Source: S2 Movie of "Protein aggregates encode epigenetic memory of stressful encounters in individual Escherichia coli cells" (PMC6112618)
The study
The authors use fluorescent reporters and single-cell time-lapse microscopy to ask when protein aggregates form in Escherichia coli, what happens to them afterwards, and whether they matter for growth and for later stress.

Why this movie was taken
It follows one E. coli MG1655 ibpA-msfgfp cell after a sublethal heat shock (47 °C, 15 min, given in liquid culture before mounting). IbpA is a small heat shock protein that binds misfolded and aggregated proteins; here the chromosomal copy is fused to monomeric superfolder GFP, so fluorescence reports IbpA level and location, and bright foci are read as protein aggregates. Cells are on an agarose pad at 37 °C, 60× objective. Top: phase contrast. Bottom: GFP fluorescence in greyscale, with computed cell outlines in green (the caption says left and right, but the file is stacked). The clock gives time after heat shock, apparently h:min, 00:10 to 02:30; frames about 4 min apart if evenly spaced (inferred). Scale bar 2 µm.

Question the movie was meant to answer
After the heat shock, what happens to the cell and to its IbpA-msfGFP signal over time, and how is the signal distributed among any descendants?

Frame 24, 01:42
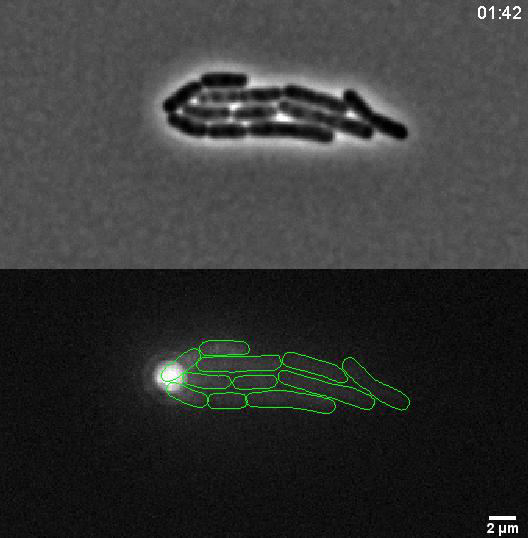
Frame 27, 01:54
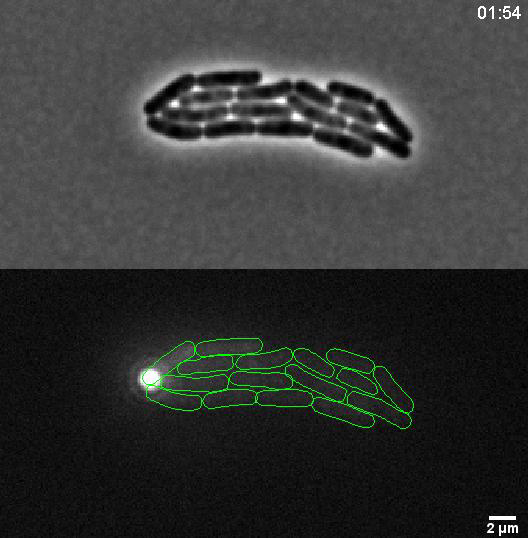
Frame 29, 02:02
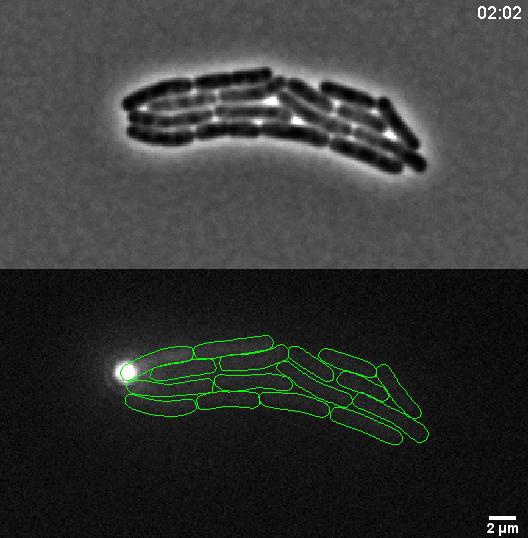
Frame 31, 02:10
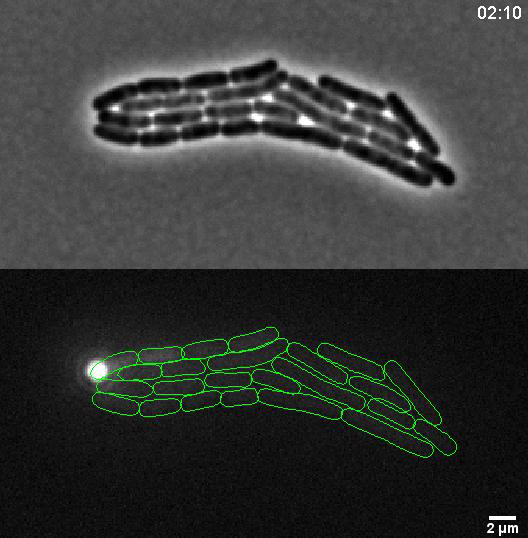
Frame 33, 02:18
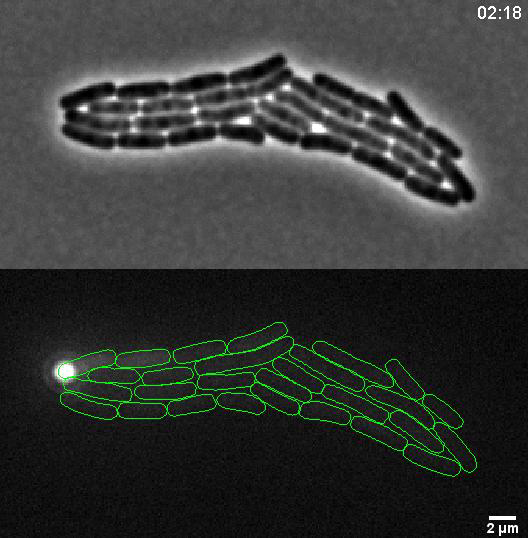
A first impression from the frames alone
The aggregate-bearing lineage holds a diffuse IbpA excess whose ratio to other cells grows over generations. Seen: the carrier's new-pole daughter has about 1.7 times the diffuse signal of a cell equally far from the focus at 01:42, and two to three times from 02:10. The carrier's cytoplasm is higher still, and the previous generation's kin are raised less. Inference: these lineages grow at similar rates, so simple dilution of a one-time unequal inheritance would keep the ratio roughly constant. A rising ratio suggests a continuing IbpA source in the carrier. The aggregate could release IbpA, or the carrier could make more because the aggregate titrates IbpA, which is reported to repress its own translation. The aggregate may thus act as a heritable chaperone reservoir that supplies cells which never receive the aggregate.

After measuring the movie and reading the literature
Old protein clump keeps its own lineage brighter
After a heat shock, the E. coli cell that keeps the protein clump passes extra dissolved small-chaperone protein to each new sister, most simply because the clump slowly dissolves, and the authors already reported this gradient and that explanation.

What cannot be decided here comes first. The movie cannot show that the aggregate releases IbpA: its focus is clipped in every frame, bleaching is not separable, and nothing tests survival.

A heat-shocked E. coli cell keeps one large IbpA-msfGFP aggregate at a pole, and one old-pole cell inherits it. The first reader noted that this carrier and its newest sister hold extra diffuse IbpA, in a ratio growing over generations.

The observation is real in the one lineage present. Three of three successive new-pole sisters start at about 62, 48 and 48 grey levels after glare removal, against 42, 25 and 18 in distant cells, giving ratios near 1.5, 1.9 and 2.7. Changing the glare correction by 30% either way does not remove it. Controls are few: one to three matched cells, two to fifteen distant ones. The rise is clear between sisters. Within a sister it is mixed: absolute signal falls with half-times of 35-43 minutes, longer than the 28-minute doubling, while the ratio falls for S2, stays flat for S3 against distant cells, and rises for S1 and S3 against matched cells, partly through over-subtraction.

The inference of a continuing source is supported, better by absolute excess than by ratio. Passive dilution should halve the excess each generation; here it is 17, 19 and 34. In S1 Movie, the one separable lineage gives 6, 13 and 15, and in S3 Movie, with production of the aggregating protein halted, two sisters give 6 and 10 on a weak signal. So 3 of 3 lineages followed agree, from eight sisters in all.

Slow release fits best. The alternative, extra translation because the aggregate titrates a self-repressing protein, is weaker than I first thought: the authors' reporter carries the ibpA 5'-UTR as well as its promoter, and it is not raised in carriers (S4C). Regulation through coding sequence remains open. S5 Fig, with small aggregates after streptomycin or peroxide, shows little or no bright sister by eye, so I claim nothing for those stresses.

The paper already contains this. It describes the gradient from the carrier to its closest relatives, colours it on lineage trees (Fig 3), rejects induction (S4 Fig), attributes it to gradual disaggregation, and uses the halted-production system (Fig 6) to support that. It shows higher survival in the brightest cells (Fig 4E) and suggests that aggregate-associated chaperones act as folding aids.

What remains are sister-to-sister numbers and an untested question, whether bright sisters without an aggregate survive better. The finding is sound, but known and already explained.

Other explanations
1. More IbpA translation in the carrier because the aggregate titrates IbpA from its own mRNA: about 7% as main cause. For: IbpA represses its own translation through the 5'-UTR, relieved when clients recruit it. Against: pSG1 carries the whole 5'-upstream region including the 5'-UTR in front of mCherry, so derepression acting there should raise mCherry, and S4C sees none (361 cells); soluble IbpA is high in carriers; the synthetic aggregate needs no such loop. Left open: regulation needing ibpA coding sequence, or slow mCherry. My first report said translation was untested; that was too strong.
2. Glare or light guiding: under 3%. Sharp steps at cell borders; stable to 0.7-1.3 glare; a raised S2 at more than 100 px.
3. One-time unequal inheritance plus dilution: under 5%. Excess does not halve.
4. Falling baseline: contributes to the rising ratio, but not to the sustained absolute excess.

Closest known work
PMC6112618 (source; opened): same strain, same gradient, same explanation, plus the folding-aid idea for carriers. Left as new: only the numbers for successive sisters. PMC10474464 (opened at passages): IbpA self-repression relieved by aggregation; basis for rival 1, no lineage data seen there. PMC10536567 (not opened; abstract seen): synthetic aggregates segregate asymmetrically in B. subtilis.

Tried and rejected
First focus finder locked on the scale-bar text; redone. Glare scaling 0.7-1.3 did not remove the effect. S3 was not matched in frames 32 and 35. Clipped-focus flux rejected in favour of a halo ring. Mass balance not attempted. My first claim that within-sister ratios are flat or falling was too simple and is narrowed. My first claim that S4 leaves translation untested is withdrawn after reading how pSG1 was built.

